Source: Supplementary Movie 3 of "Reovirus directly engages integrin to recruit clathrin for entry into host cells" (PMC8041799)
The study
The authors use atomic force microscopy and confocal imaging to study how reovirus interacts with β1 integrin at the cell surface, and whether this has a role in uptake.

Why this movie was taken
It is one of several conditions compared with untreated virus-coated beads. A 400 nm gold nanoparticle coated with T3SA+ reovirus virions (Alexa 647, red) is held by a hollow FluidFM cantilever against a living CHO cell expressing JAM-A and BFP-tagged clathrin light chain (shown in green instead of blue). Neu5Ac (1 mM), a short sialylated glycan that the viral attachment protein σ1 can bind, was added. Cells were freshly seeded on Concanavalin-A; the medium for virion experiments contained 2 mM Mn2+. The contact force was set to 500 pN, then held at 300 pN. Single-channel-overlay view, one frame every 2.01 s for about 10 min, played at about 16x. No clock or scale bar is visible in the frames supplied; the vertical line at left is not explained.

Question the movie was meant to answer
With Neu5Ac present, does the clathrin signal around the virus-coated bead change over time compared with elsewhere in the cell?

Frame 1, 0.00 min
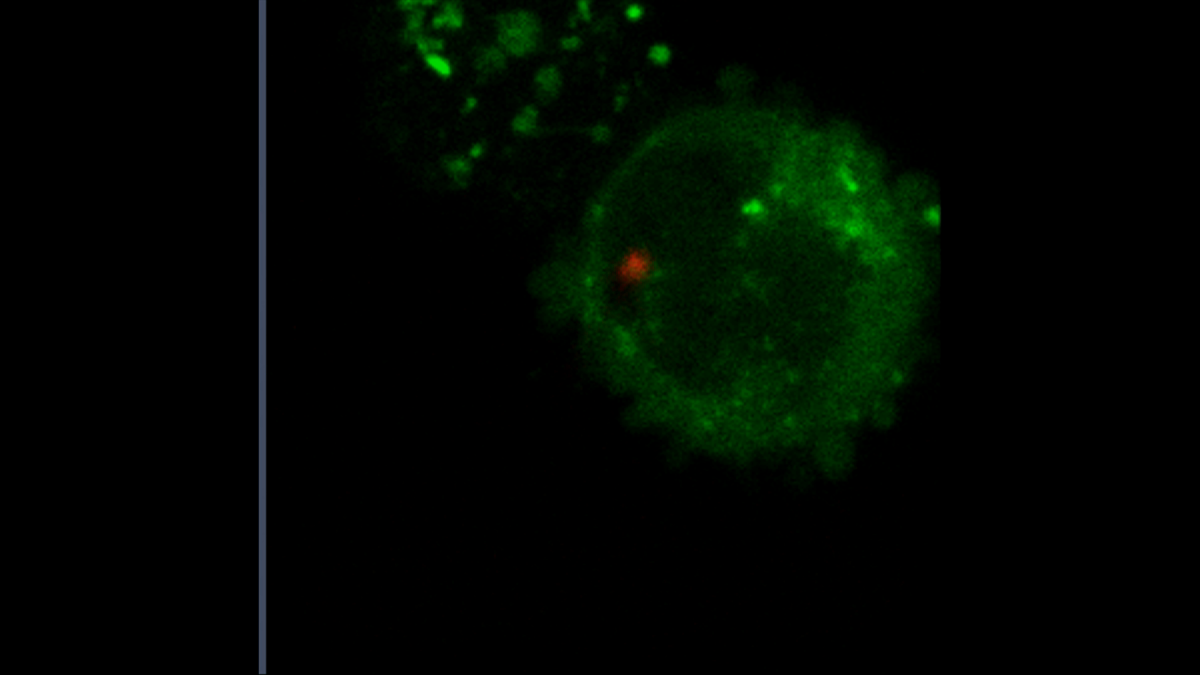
Reovirus normally enters a cell stepwise: σ1 attaches first to sialylated glycans, then to JAM-A, and the λ2 capsid protein, which carries integrin-binding RGD and KGE motifs, engages β1 integrin and leads to internalization by clathrin or caveolae (PMC4557281). Clathrin triskelia, each of three heavy chains with light chains, are recruited by adaptors to the inner membrane, where they assemble the coat of a budding pit. Here Mn2+ favours the integrin's active conformation, and soluble Neu5Ac occupies σ1's glycan site; earlier force measurements suggest this also shifts σ1 toward stronger JAM-A binding (PMC6773860). The experiment asks whether a virion-covered bead, pressed on but held by the cantilever, draws clathrin to its contact. A 400 nm bead exceeds a typical coated pit, so any response may be a broader patch.

The freshly seeded CHO cell is still round, with bleb-like bulges at its edge. Its clathrin light chain fills a cytoplasmic rim around a dark interior, probably the nucleus, with brighter spots concentrated on the side away from the bead, possibly trans-Golgi or endosomal clathrin. The neighbouring cell holds strong puncta. The virions lie just inside the near rim, seen in projection. Beside them a rounded hollow excludes clathrin light chain even more than the nucleus does, so the cantilever tip is probably denting the cell there, although a vacuole is possible. Only a faint clathrin spot sits on the virions' other side, so this is the baseline for recruitment.

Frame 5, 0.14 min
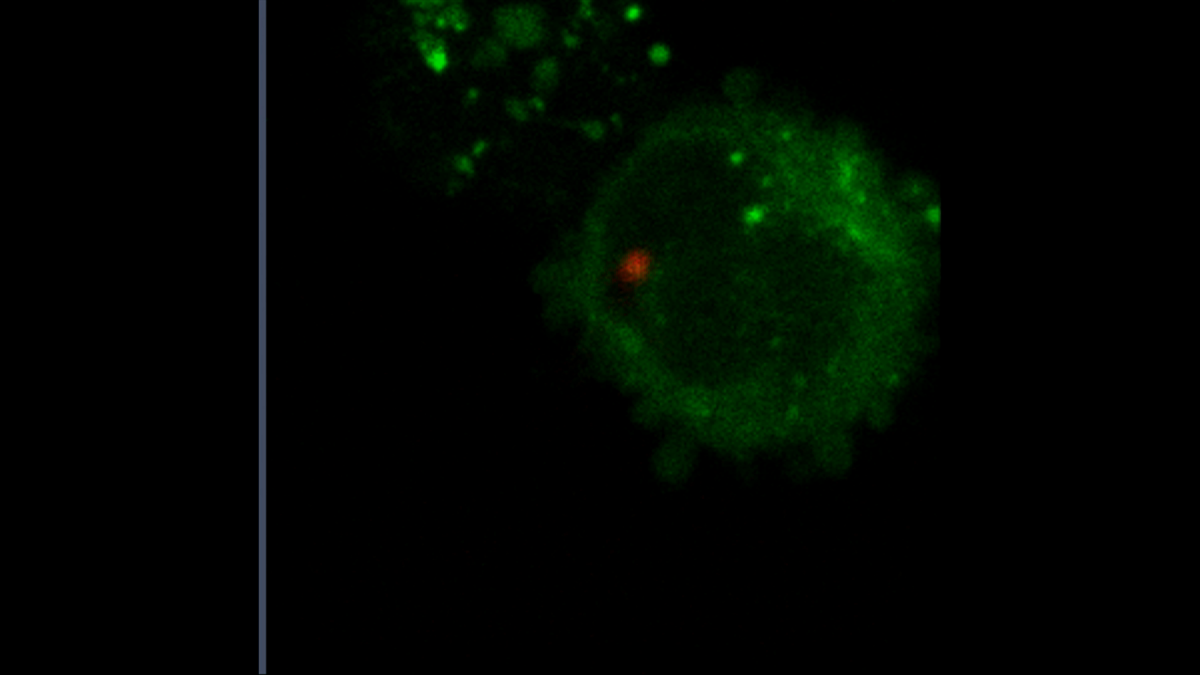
The cell's clathrin-bearing compartments are already trafficking, but within these 8 seconds none has gathered at the virions. One punctum appears beside the brightest internal spot and, if it is the same structure from frame to frame, travels toward the cell edge for about 4 seconds, then almost stops while the bright spot stays put. A coated pit is tethered at the membrane and usually takes tens of seconds to form, so this run-then-pause is better explained by an endosome or Golgi-derived carrier pulled along microtubules by motors. Movement through the optical plane could contribute.

The cortex is active too: a new bleb swells from the side nearest the bead within about 2 seconds and persists, filled with diffuse clathrin light chain. Cytosol has probably flowed in under actomyosin pressure where membrane detached from cortex.

The virions stay in place, and the faint clathrin spot beside them weakens, so it was not the start of a growing patch.

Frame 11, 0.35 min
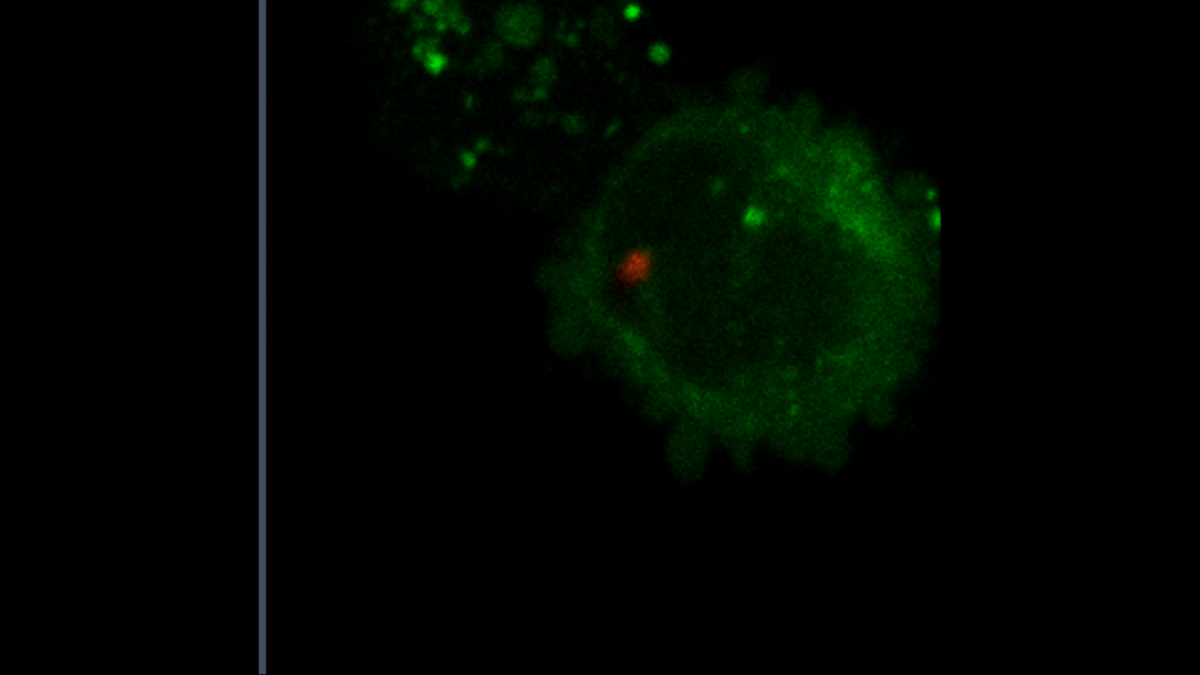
The clathrin-bearing membranes away from the virions are still being remodelled and moved, with no recruitment to the bead. The brightest internal compartment stretches into a short rod for about 6 seconds, then is compact again, keeping its position without visibly shedding a carrier. An endosome briefly pulled by microtubule motors, while its membrane tension and tethers resist, would behave this way; two neighbouring vesicles shifting relative to each other could look the same.

The small punctum that had paused now reverses, drifting inward over about 12 seconds and fading, probably by leaving the focal plane, though loss of its coat is possible. This supports a motile carrier over a fixed surface pit. Because it crosses the dark interior, it must lie in cytoplasm above or below the nucleus, if that region is nucleus.

Blebs keep reshaping, and one beside the virions enlarges in the last 2 seconds. The virions stay put, without sustained clathrin enrichment beside them.

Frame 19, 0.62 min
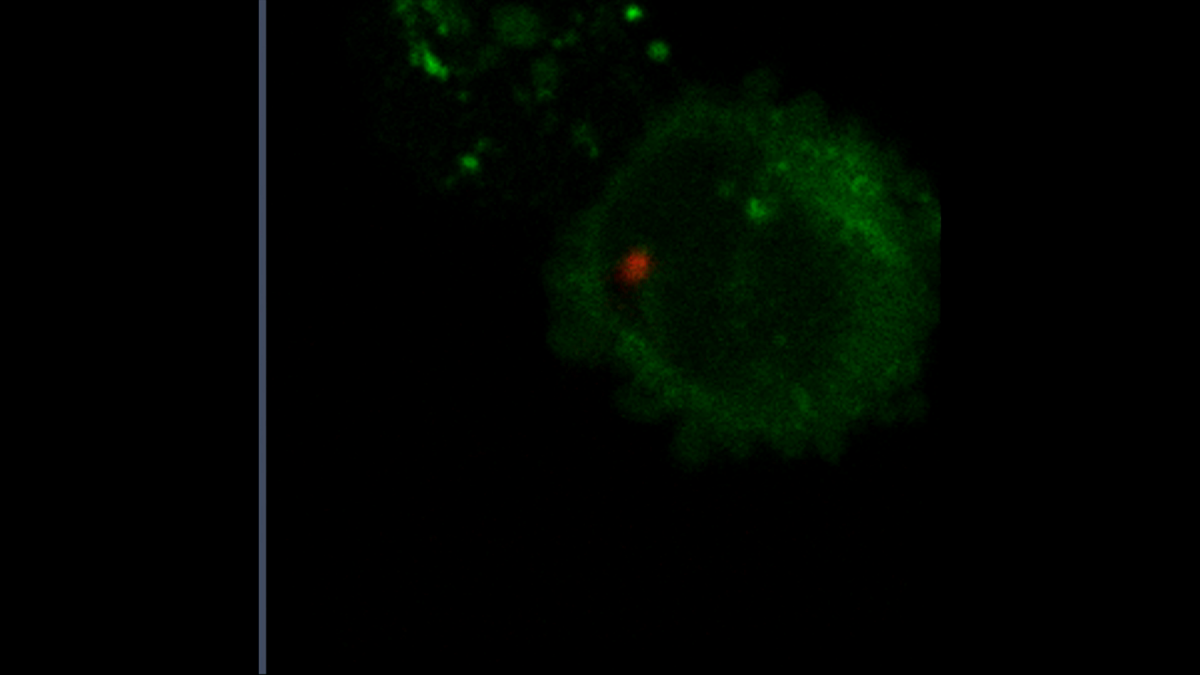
Clathrin-bearing compartments keep changing shape away from the virions, while none builds up at the contact. The brightest internal compartment, compact at the start, becomes lobed by about 0.49 min and ends dimmer and irregular without travelling far. An endosome or Golgi-derived membrane extending a bud or tubule would look like this, as would two adjoining vesicles partly leaving focus; no carrier visibly separates. In the neighbouring cell, a strong clathrin cluster draws out into a rod over the same period and stays elongated, so such remodelling is not particular to the bead-contacted cell.

The cortex is still cycling. A bleb swells from the rim below the virions from about 0.49 min, while a longer protrusion farther along shortens slightly, consistent with cytosol flowing into weak spots as actomyosin rebuilds elsewhere.

The virions remain stationary, without a clathrin patch. At about 37 seconds this does not rule out later recruitment.

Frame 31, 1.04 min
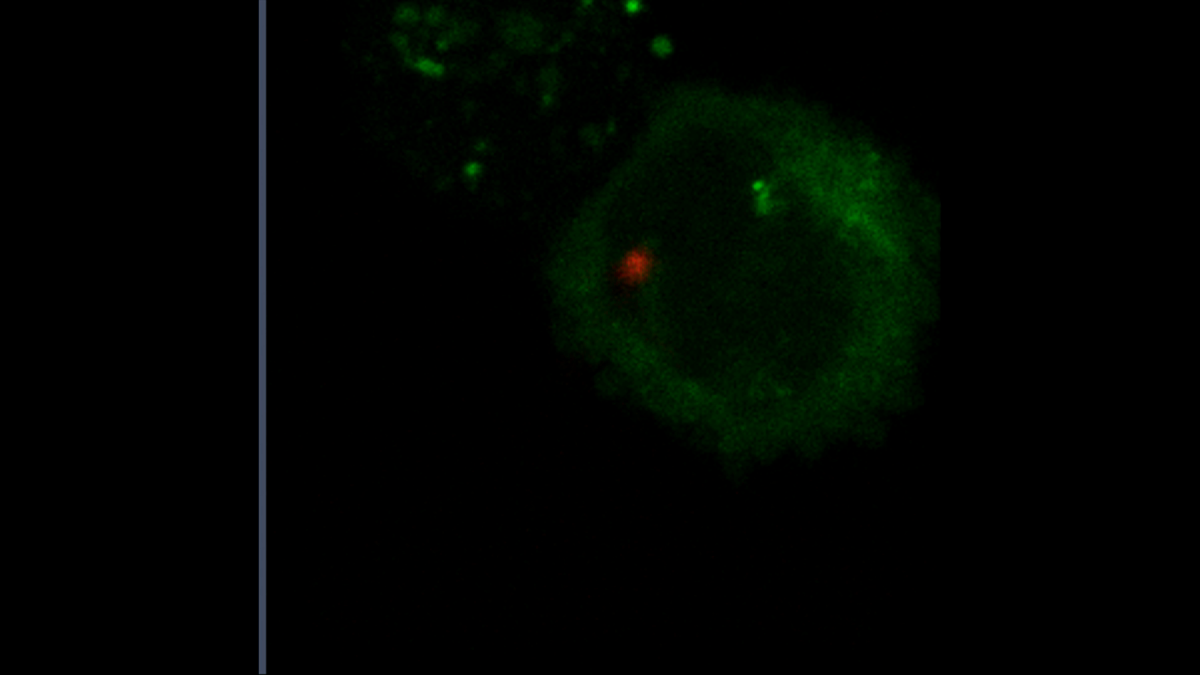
A single clathrin punctum now lights up beside the virions, the clearest candidate for a local response so far, but it does not last. It brightens just outside their upper side at about 0.69 min, reaches roughly 1.5 times the rim cytoplasm at 0.83 to 0.90 min, edges slightly away from the virions and is nearly gone by 1.04 min. About 20 seconds suits a short-lived coated pit or an endosome crossing the focal plane; a growing coat under the bead should have stayed and enlarged.

The internal clathrin-bearing membranes may be exchanging material. The faint carrier that had drifted inward earlier has not left: it hovers on the virion side of the brightest compartment, then approaches it from 0.94 to 1.01 min. At 1.04 min it is gone, and a sharp, bright spot sits at the compartment's end toward the nearer cell margin. A carrier docking on an endosome or Golgi-derived membrane would fit, with the fast last step driven by a motor. The compartment could instead be extending its own coated bud; fusion cannot be resolved here.

At the cortex, retraction now outweighs expansion, and bulges below the virions shrink. In other blebbing cells, actin reassembles under the detached membrane and myosin pulls it back over a minute or two (PMC4632591).

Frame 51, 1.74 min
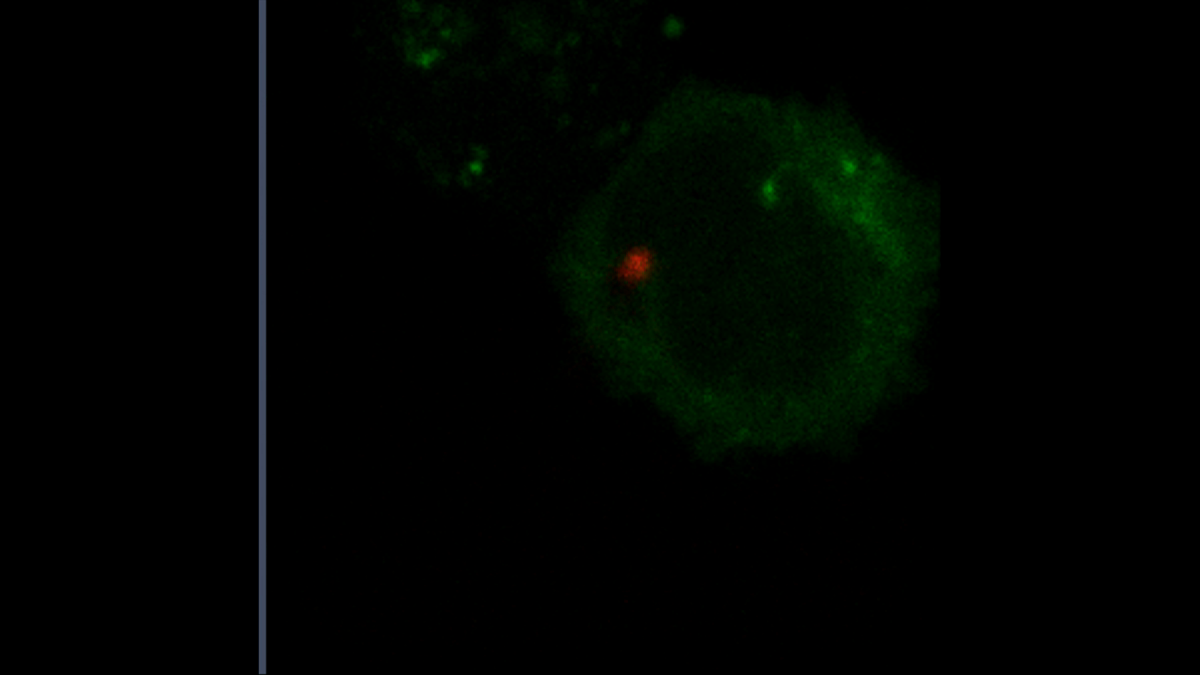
The clathrin-bearing compartment opposite the virions is reorganizing again, and the sharp spot that joined its edge does not last as a separate body. By 1.15 min the two form one tilted rod, which becomes more compact by about 1.5 min. This fits a carrier being absorbed, or a coated bud relaxing back, though rotation or a focus change could look similar. From about 1.67 min to 1.74 min a faint curved strand reaches from the compartment toward the clathrin-rich cytoplasm at the far rim, perhaps an endosomal or Golgi tubule pulled along a microtubule; it recurs from frame to frame but is faint.

Within that rim, a hazy clathrin spot at 1.53 min sharpens into a distinct punctum by 1.63 min and is still there at 1.74 min. Sharpening in place suggests a carrier entering focus, though coat assembly is possible.

Small blebs roughen the cortex near this punctum while bulges below the virions retract further, so blebbing sites keep shifting. The virions remain fixed. The punctum that flared beside them in the previous minute leaves only a faint trace that fades, so there is still no sustained recruitment.

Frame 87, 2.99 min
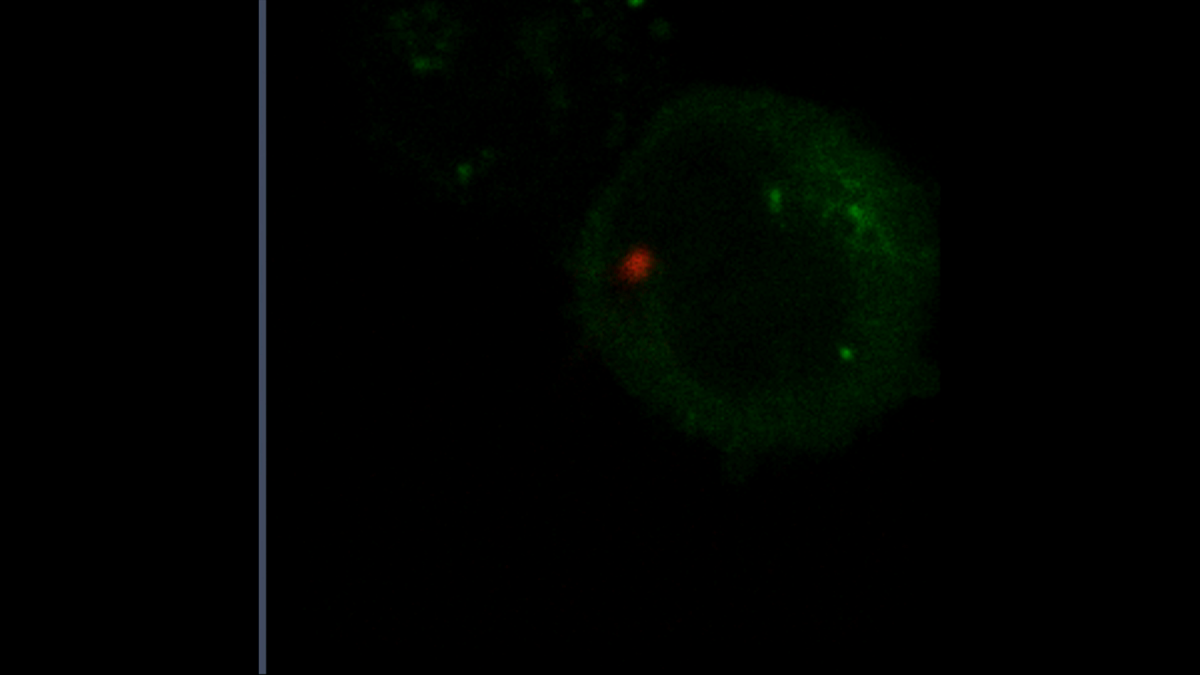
Carriers in the clathrin-rich cytoplasm opposite the virions feed a brighter cluster there. The rim punctum stays distinct until about 2.12 min, nearly disappears, flares again close by at 2.26 min and is gone by 2.29 min, so it was probably moving in depth and not losing its coat once and for all. A punctum that appears at 2.64 min then shifts deeper over about 8 seconds and holds as a bright spot by 2.78 min; at 2.99 min the region looks like a patchy network. Golgi or recycling-endosome membranes gathering carriers could do this, although membranes shifting into focus would look similar. The nearby isolated compartment becomes compact by 2.57 min and elongates again by 2.99 min. The curved strand fades after about 1.9 min, so it was at most a brief tubule. A sharp punctum appears at the inner edge of the rim at 2.99 min, probably a carrier arriving from another plane, too abruptly to call new coat assembly.

The cortex beside the virions draws inward while new protrusions emerge elsewhere, so actomyosin is still reshaping the cell. The cantilever-held virions do not follow that edge. Meanwhile the nuclear edge facing them has backed away, and diffuse clathrin cytoplasm now fills the strip between. At three minutes, no sustained recruitment is evident.

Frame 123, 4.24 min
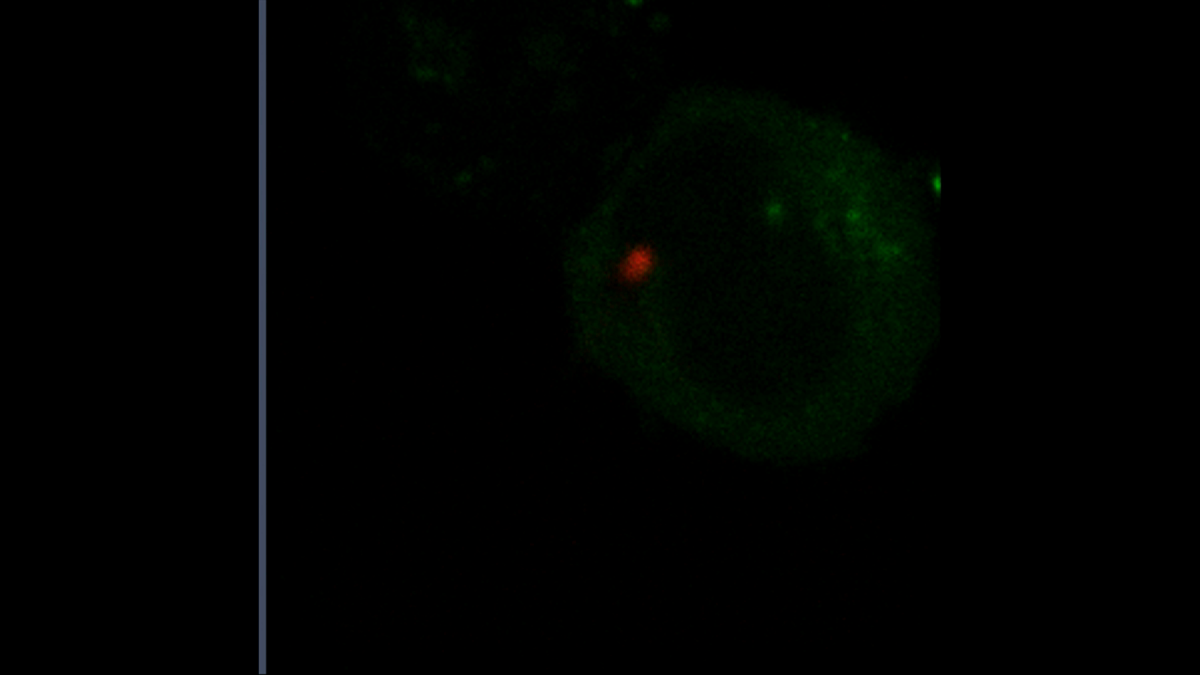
The cell's cytoplasm moves in around the contact: the lower part of the hollow beside the virions fills between about 2.9 and 3.6 min, shrinking it by roughly a third while its width hardly changes. Only diffuse clathrin light chain enters. The tip may press less deeply, or the cortex may be flowing in around it; a vacuole partly emptying would look similar.

Opposite, carriers keep passing, but none is captured at the contact. The sharp punctum at the rim's inner edge is gone by 3.09 min. Another enters near the outer rim at about 3.75 min and moves inward over about 10 seconds before fading, and a third lies between the isolated compartment and the patchy network from 3.92 to 4.06 min. A directed run and such brief visits fit motor-driven carriers crossing the focal plane. The network grows diffuse by 3.19 min and resolves into puncta again from about 3.4 min, so it is probably a lasting Golgi or recycling-endosome region seen at changing depth.

A bright clathrin structure appears at the far outer edge, cut off by the field, so whether it belongs to this cell is unclear.

Diffuse clathrin signal is now under two fifths of its starting level and the neighbour's about a seventh, declining steadily as bleaching would. Still, no patch forms at the stationary virions.

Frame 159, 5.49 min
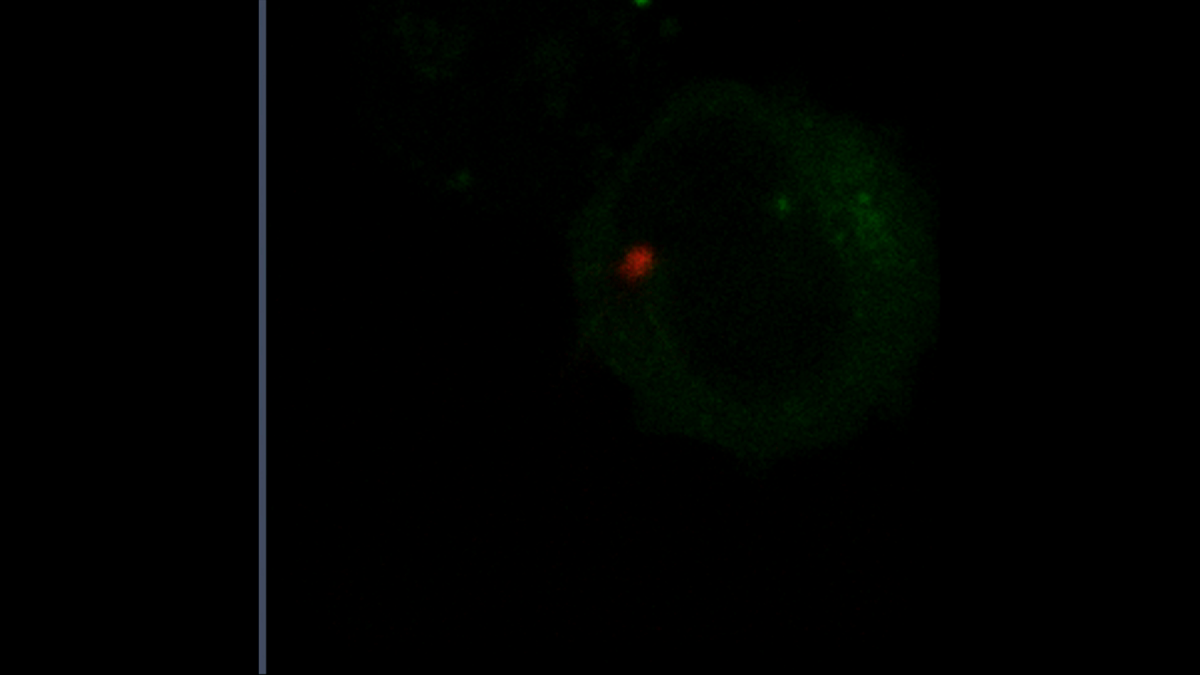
The clathrin-bearing membranes opposite the virions settle around one or two dark-centred loops, with a bright band along the outer side, and none of this reaches the contact. A loop is already clear soon after 4.24 min and can be followed at nearly the same place through 5.49 min. Beside it, puncta draw into a short ribbon by 4.65 min with one bright spot at its inner end; the ribbon shortens by 5.28 min and its bright spot spreads by 5.49 min. A loop that outlasts the ribbon favours a stable scaffold, such as a swollen endosome studded with coats or a bent Golgi ribbon, on which carriers cluster and disperse, though tilting through the focal plane contributes. The isolated compartment blurs from about 5.0 to 5.3 min and is compact again by 5.49 min, which favours a focus change for at least part of the dimming.

The cortex becomes more active: bulges appear on the lower side from 4.65 min and on the upper edge by 4.86 min, peak near 4.9 min and are partly withdrawn by 5.49 min. Actomyosin pressure is probably opening new weak spots, although slow spreading on Concanavalin-A could also extend these edges.

The virions stay put, and the clathrin light chain beside them remains diffuse. More than five minutes of contact has produced no visible recruitment.

